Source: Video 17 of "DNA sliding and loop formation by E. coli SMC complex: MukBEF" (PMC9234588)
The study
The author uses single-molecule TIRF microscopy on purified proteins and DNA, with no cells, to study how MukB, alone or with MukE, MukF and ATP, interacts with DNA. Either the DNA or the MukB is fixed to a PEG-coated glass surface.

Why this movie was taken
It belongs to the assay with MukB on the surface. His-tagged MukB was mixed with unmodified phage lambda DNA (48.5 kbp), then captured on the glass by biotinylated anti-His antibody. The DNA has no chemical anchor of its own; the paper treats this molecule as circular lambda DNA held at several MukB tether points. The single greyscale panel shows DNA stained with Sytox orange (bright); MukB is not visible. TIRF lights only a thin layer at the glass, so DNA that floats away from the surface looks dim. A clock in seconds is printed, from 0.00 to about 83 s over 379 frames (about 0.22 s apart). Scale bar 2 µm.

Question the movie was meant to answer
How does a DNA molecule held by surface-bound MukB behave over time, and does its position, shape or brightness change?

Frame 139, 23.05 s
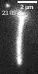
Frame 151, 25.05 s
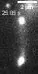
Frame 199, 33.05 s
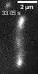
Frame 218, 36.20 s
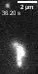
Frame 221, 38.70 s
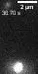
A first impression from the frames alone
DNA may slide through the MukB grips after the break, feeding the end coils into the link as slack. Seen: both end masses are large at 25.2 s, and by about 27 s both are much smaller while the link bows far more. The notes measure swings more than twice as wide as before, with the tips still fixed. Inference: losing one of two equal parallel strands should not by itself slacken the survivor between fixed clamps. The midline of two strands, free or bundled, should then swing only about 1.4 times wider. A larger gain suggests extra contour length entering the link, so MukB would hold DNA as a slippery ring or loose clamp and not as a fixed bond. Loss of an internal grip, or tails lifting out of the TIRF layer, could give part of this.

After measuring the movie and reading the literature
Cut DNA loop slackens between its protein anchors
After one side of a DNA loop held at two protein anchors snaps, the remaining strand swings more widely than the loss of one strand explains, which fits (but does not prove) DNA slipping through the anchors, as the source paper already says.

What went against the idea comes first. In this one molecule, end-coil and link signals do not trade off; the bottom coil shrinks briefly and then recovers; and the swing does not grow significantly with time. The decisive test, a mark on the DNA passing a grip, cannot be run on these movies.

What is seen: a DNA loop held at two points on the glass is a straight bright rod until just before 24.85 s. One frame later the link has lost about half its signal and two coils sit at the ends. Mid-link variance then rises 7.9-fold (95% CI 4.7-11.6), or 10.5-fold after correcting for tip motion; windows within the pre-break period differ by at most about 1.4-fold. About 11 s after the break the top end lets go and retracts toward the bottom grip. Before the break the swing forms one smooth arch, so no hidden middle grip shows.

The end-coil part is weaker. A second mobile coil sat at the top grip before the break and left by about frame 158, so much of the fall in top mass is that object leaving.

What is inferred: DNA slips through a grip into the surviving arm. In simulations with fixed grips and camera blur, equal arms give a ratio of 2 to 3.5. Bundled unequal arms can reach or pass the measured ratio, so the ratio alone does not prove slippage. However, no fixed-grip case reached the measured post-break swing of 2.95 px (largest 2.15), while cases with extra DNA in the link reached 1.7-2.8 px. The model is uncalibrated and even slippage falls a little short. I put slippage at about 60%, and supercoil or bundle release at about 25%.

Of five other movies opened, one gives partial support. In the four-point lambda movie the link brightens while the coil still sits at point 2, but the coil's own loss is clear only once it moves into the link. The paper's no-sliding condition (mmc21) shows fragments staying on the surface, but no single loop could be compared.

The source paper already makes the claim. Fig 4B is this molecule, described as a 44 kb plasmid that breaks and slides through two tether points. File numbers run two ahead of the paper's, so the lambda description supplied belongs to another file. Ring-like MukB binding was shown earlier in bulk, and ATP-independent sliding of another bacterial SMC was imaged. Only the swing measurement is new. Cause, ring topology and direction remain untested.

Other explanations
1. Release of supercoils or of a bundled, unequal pair, grips fixed. For: the variance RATIO can be met; bundled unequal arms gave 5.3-54, so my earlier limit of about four holds only for equal or independent arms. Paper calls the plasmid supercoiled. Against: such cases gave too small a swing both before (0.19-0.63 v 1.05 px) and after (1.15-1.71 v 2.95 px). Torsion itself not simulated. About 25%.
2. Fixed grips, loss of one of two equal strands. Simulated ratio 1.95-1.99 independent, 2.6-3.5 bundled. Fits the first 8 frames (3.0-3.6) but not 7.9 (4.7-11.6) later. Under 5%.
3. Hidden internal grip lost. Against: pre-break SD profile is one smooth arch (0.60, 0.88, 1.07, 1.10, 1.06, 0.95, 0.67, 0.26 px). About 5%.
4. Dangling tails, flow, or loosened tips widen the swing. Tips did loosen (0.77 and 0.61 px), but chord subtraction leaves 10.5. Tails not excluded. About 5-10%.
5. Second coil or tails leaving the TIRF layer explain the end-mass drop. Very likely for much of the top mass; does not explain the swing.
6. Grip unbinding rather than sliding at frame 215: not excluded.

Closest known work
Nearest: PMC9234588 (source, opened): same movie, same conclusion of DNA sliding through MukB after breakage. Left as new: only the swing measurement.
PMC4937444 (opened, passages): bulk pull-down; MukB binds circular DNA in a salt-resistant, topological way, linear dsDNA is not retrieved, and release after linearising bound DNA is tested. Same ring idea; no imaging.
PMC4725763 (opened, passages): B. subtilis SMC switches between static binding and ATP-independent 1D diffusion on stretched DNA; different SMC, protein moves on DNA.
PMC5167347 and PMC8669397 (abstracts only): cohesin diffusion consistent with topological entrapment; MukBEF cryo-EM with DNA threaded through the ring.

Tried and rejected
Coil-link correlations, level and frame to frame: none significant. Trend of swing: not significant. My first reading of mmc19 as a direct coil-to-link swap (12.7k to 6.8k; 364 to 634 per px): narrowed, since a position profile shows the coil moving into the link from about frame 345. My earlier general fourfold limit: rejected by simulation for bundled unequal arms. Autocorrelation blur correction: unstable (2.9 to 28 px2), unused. Pre-break clipping is slight (0.78 saturated pixels per link row). Marked DNA passing the grip: cannot be tested, no marks in any movie.

